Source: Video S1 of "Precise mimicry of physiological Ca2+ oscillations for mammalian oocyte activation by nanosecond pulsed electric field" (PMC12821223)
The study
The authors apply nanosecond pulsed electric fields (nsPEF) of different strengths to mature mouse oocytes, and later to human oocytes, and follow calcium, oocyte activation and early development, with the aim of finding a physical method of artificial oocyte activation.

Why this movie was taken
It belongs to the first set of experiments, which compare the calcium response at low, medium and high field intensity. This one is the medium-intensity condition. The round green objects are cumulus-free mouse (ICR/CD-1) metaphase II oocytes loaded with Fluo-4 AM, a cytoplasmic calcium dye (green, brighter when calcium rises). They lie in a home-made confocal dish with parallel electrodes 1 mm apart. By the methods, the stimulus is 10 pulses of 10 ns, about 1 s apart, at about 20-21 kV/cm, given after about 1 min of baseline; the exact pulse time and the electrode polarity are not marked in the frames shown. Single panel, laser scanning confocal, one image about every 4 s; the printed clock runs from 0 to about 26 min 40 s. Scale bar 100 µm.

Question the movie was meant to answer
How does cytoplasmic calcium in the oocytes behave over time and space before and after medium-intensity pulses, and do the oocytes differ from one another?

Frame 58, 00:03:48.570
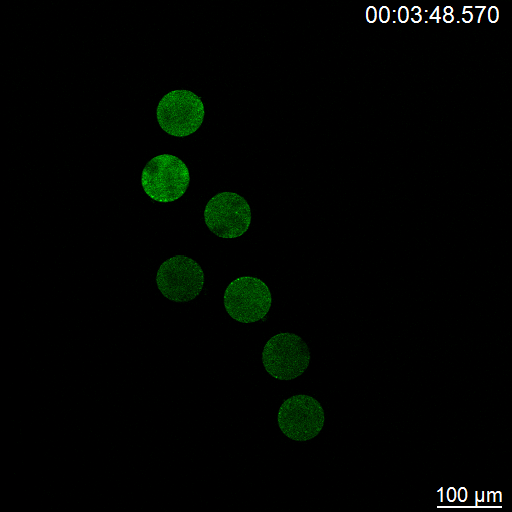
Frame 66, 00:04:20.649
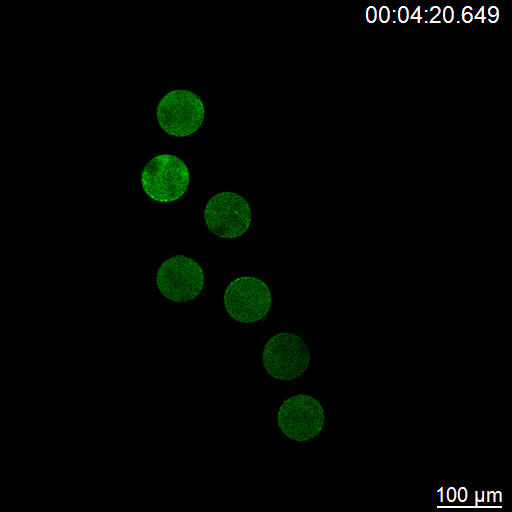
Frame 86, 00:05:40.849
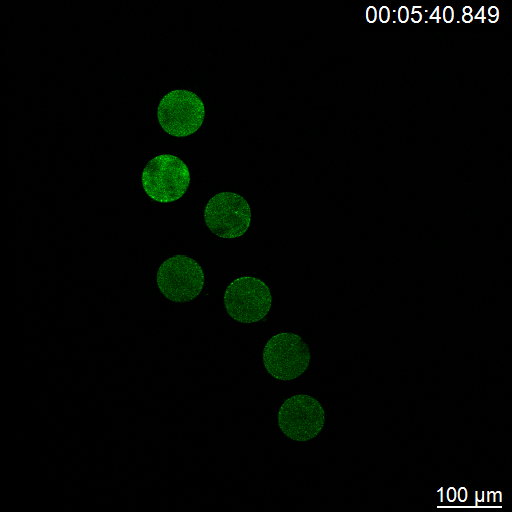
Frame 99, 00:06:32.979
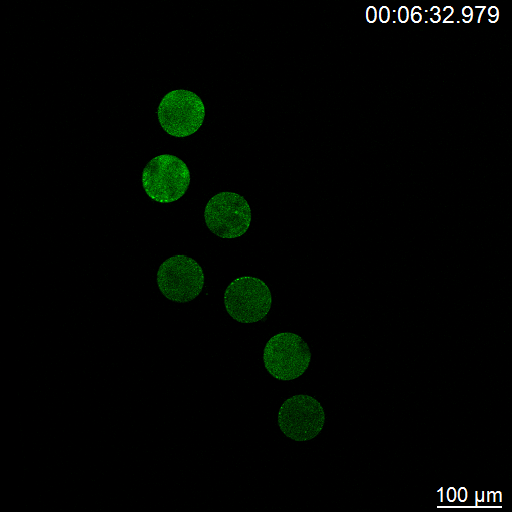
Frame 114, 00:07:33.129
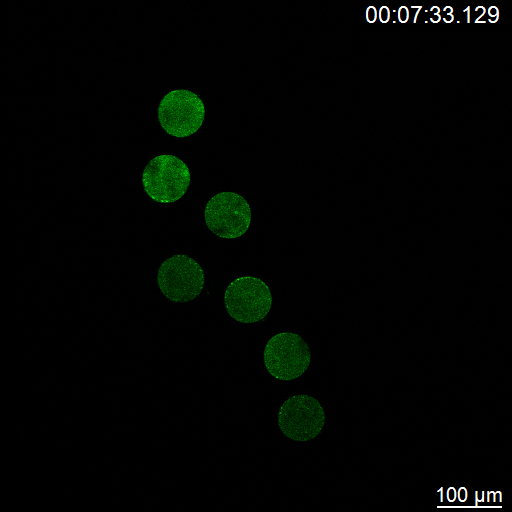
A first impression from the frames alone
Two oocytes keep making slow, repeated whole-cell calcium transients for over 20 minutes without sperm. The fourth crests near 4:33, 10:10, 14:46, 19:11 and 23:36 at about 2.3-2.5 times baseline. The sixth crests near 6:29, 11:18, 16:59 and 22:43 at about 1.7-1.9. Each later rise creeps, steepens, then clears more slowly. From other work, a brief electrical stimulus to a mouse egg usually gives one rise per pulse, with repetition needing repeated pulses or raised IP3. Regenerative IP3-receptor release is the likely inference. The upstrokes last tens of seconds, unlike later sperm-driven spikes, so entry-driven or pump-driven oscillation remains possible. The baseline is too short to exclude a spontaneous or dye/light-driven rhythm.

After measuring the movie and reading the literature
Some pulsed mouse eggs keep cycling calcium
In one film of seven unfertilised mouse eggs given brief electric pulses, two eggs kept making slow whole-cell calcium rises for over 20 minutes, but all seven also show a second pulse-like step at about 3 minutes, so the film may not follow a single stimulus as the paper says.

What could not be tested comes first. There is one film, seven oocytes, no unpulsed control, no drug and no pulse log. Cause and mechanism are inferred.

An unfertilised mouse egg usually waits for sperm before calcium cycles. In this film two of seven eggs cycle after electric pulses. Oocyte 4 makes five whole-cell rises to 2.2-2.5 times baseline, 261-337 s apart; oocyte 6 makes four to 1.7-1.9 times, 289-345 s apart. These are far above baseline noise of under 1% and are not drift or saturation. Two others (5, 7) make two or three damped rises; three (1, 2, 3) do not oscillate. Later rises creep, then steepen. Slow clearing is true of oocyte 4, not of most rises in oocyte 6.

The first reader assumed one brief stimulus. The pixels put that in doubt. All seven eggs rise at 1:20-1:28, left side first, and all seven step again at 3:04-3:12, again left side first. No other time in the film has both properties, and spontaneous upstrokes do not show them. In both onset frames the lower cells have risen most, as a field-wide event caught mid-scan would give. The paper cites this video for oscillation without further pulses and calls the second spike unprompted and uniform. I put a second stimulus at about 0.8. Against it, the second step is smaller in all seven and does not decay cleanly, and polarity alone could be inherited from the first pulse. After 3:12 no further common event appears, so the later rises are not driven by later trains.

The likely engine is IP3-receptor release with refilling, about 0.7. The paper's other eggs support it: repetition stops with thapsigargin or xestospongin C, survives EGTA and is sparser under 2-APB. But those eggs cycle faster and for less time than the two here, so carrying the result over is inference. A spontaneous or light-driven rhythm remains possible: the baseline is about 80 s. Unpulsed controls did not activate, but that is not a calcium record. Weak correlation of oocyte 7 with 4 and with 5 is explained by a shared step; coupling is not excluded.

The core result is the source paper's own. What remains is a slower, longer rhythm in two of seven eggs and an unmarked pulse-like step in seven of seven. The pulse log, plus unpulsed, single-train and double-train films with a baseline over 10 min, would settle both.

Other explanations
1) Spontaneous, light- or dye-driven rhythm, about 0.15. For: the baseline is only about 80 s and I found no unpulsed calcium trace in the figures viewed. Against: crests of 4, 5, 7 come 76-84 s after the second step, though 6 takes 200 s; unpulsed controls activate at 0% (Fig 2a), but those were not imaged for calcium. 2) Entry- or pump-driven rhythm after lasting leak, about 0.13. For: calcium ends above baseline in 7/7 (1.14-1.48). Against: persistence in EGTA, loss with TG or XC. 3) Each later rise triggered by an unmarked pulse: <0.02; four late windows are left-positive in 7/7 (frames 200, 201, 260, 358) but their means are only 0.007-0.011, no larger than 14 windows of opposite sign. 4) Focus, drift or saturation: <0.02. 5) For the second step: a true unprompted release keeping the polarity left by the first pulse, about 0.12; left-side priming explains polarity but not synchrony in seven unequal cells. The paper calls its second spike uniform, which this is not. 6) A non-electrical jolt such as flow or handling, about 0.08; no image shift seen. 7) Coupling between eggs: oocytes 4 and 7 correlate (r 0.56; 1.1% of circular shifts as high) and 5 and 7 (0.41; 2.7%), of four pairs tested; 4 and 6 do not (-0.14). A shared reset is enough; coupling is not excluded.

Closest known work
Nearest: PMC12821223 (source, opened). Same cells, dye and pulses; already reports sperm-free repeated rises and assigns them to IP3 receptors. Left as new: slower, longer rhythm in 2/7 oocytes and the unmarked second step in 7/7. PMC4999807 (passages opened): 10-ns or 100-us pulses mimic spontaneous calcium spikes in human mesenchymal stem cells, which already oscillate. PMC5397732 (passages opened): one 100-us pulse adds a spike or pauses existing oscillations; not started in quiet cells. PMC8601230 (passages opened): strontium drives persistent sperm-free oscillation in mouse eggs. PMC10647260 (passages opened): nsPEF calcium fluxes in other cells. PMC7429721 (search abstract only): calcium transporters in mouse oocyte oscillations. Ozil and Swann, and electroporated IP3 in mouse eggs, are leads from memory; two searches did not return them.

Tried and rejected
Saturation, drift, shift and clipping. Later pulses as triggers. Left-first wave in later rises: absent; frames 60-68, the upstrokes after the second step, are slightly right-weighted in 7/7 in most windows, about -0.02, probably the left excess fading before the window. Fig 1e as a view of this field: layout differs. Egg-to-egg coupling: suggestive in 2 of 4 pairs, confounded by the shared step, not claimed. Fig S1 image: not openable.

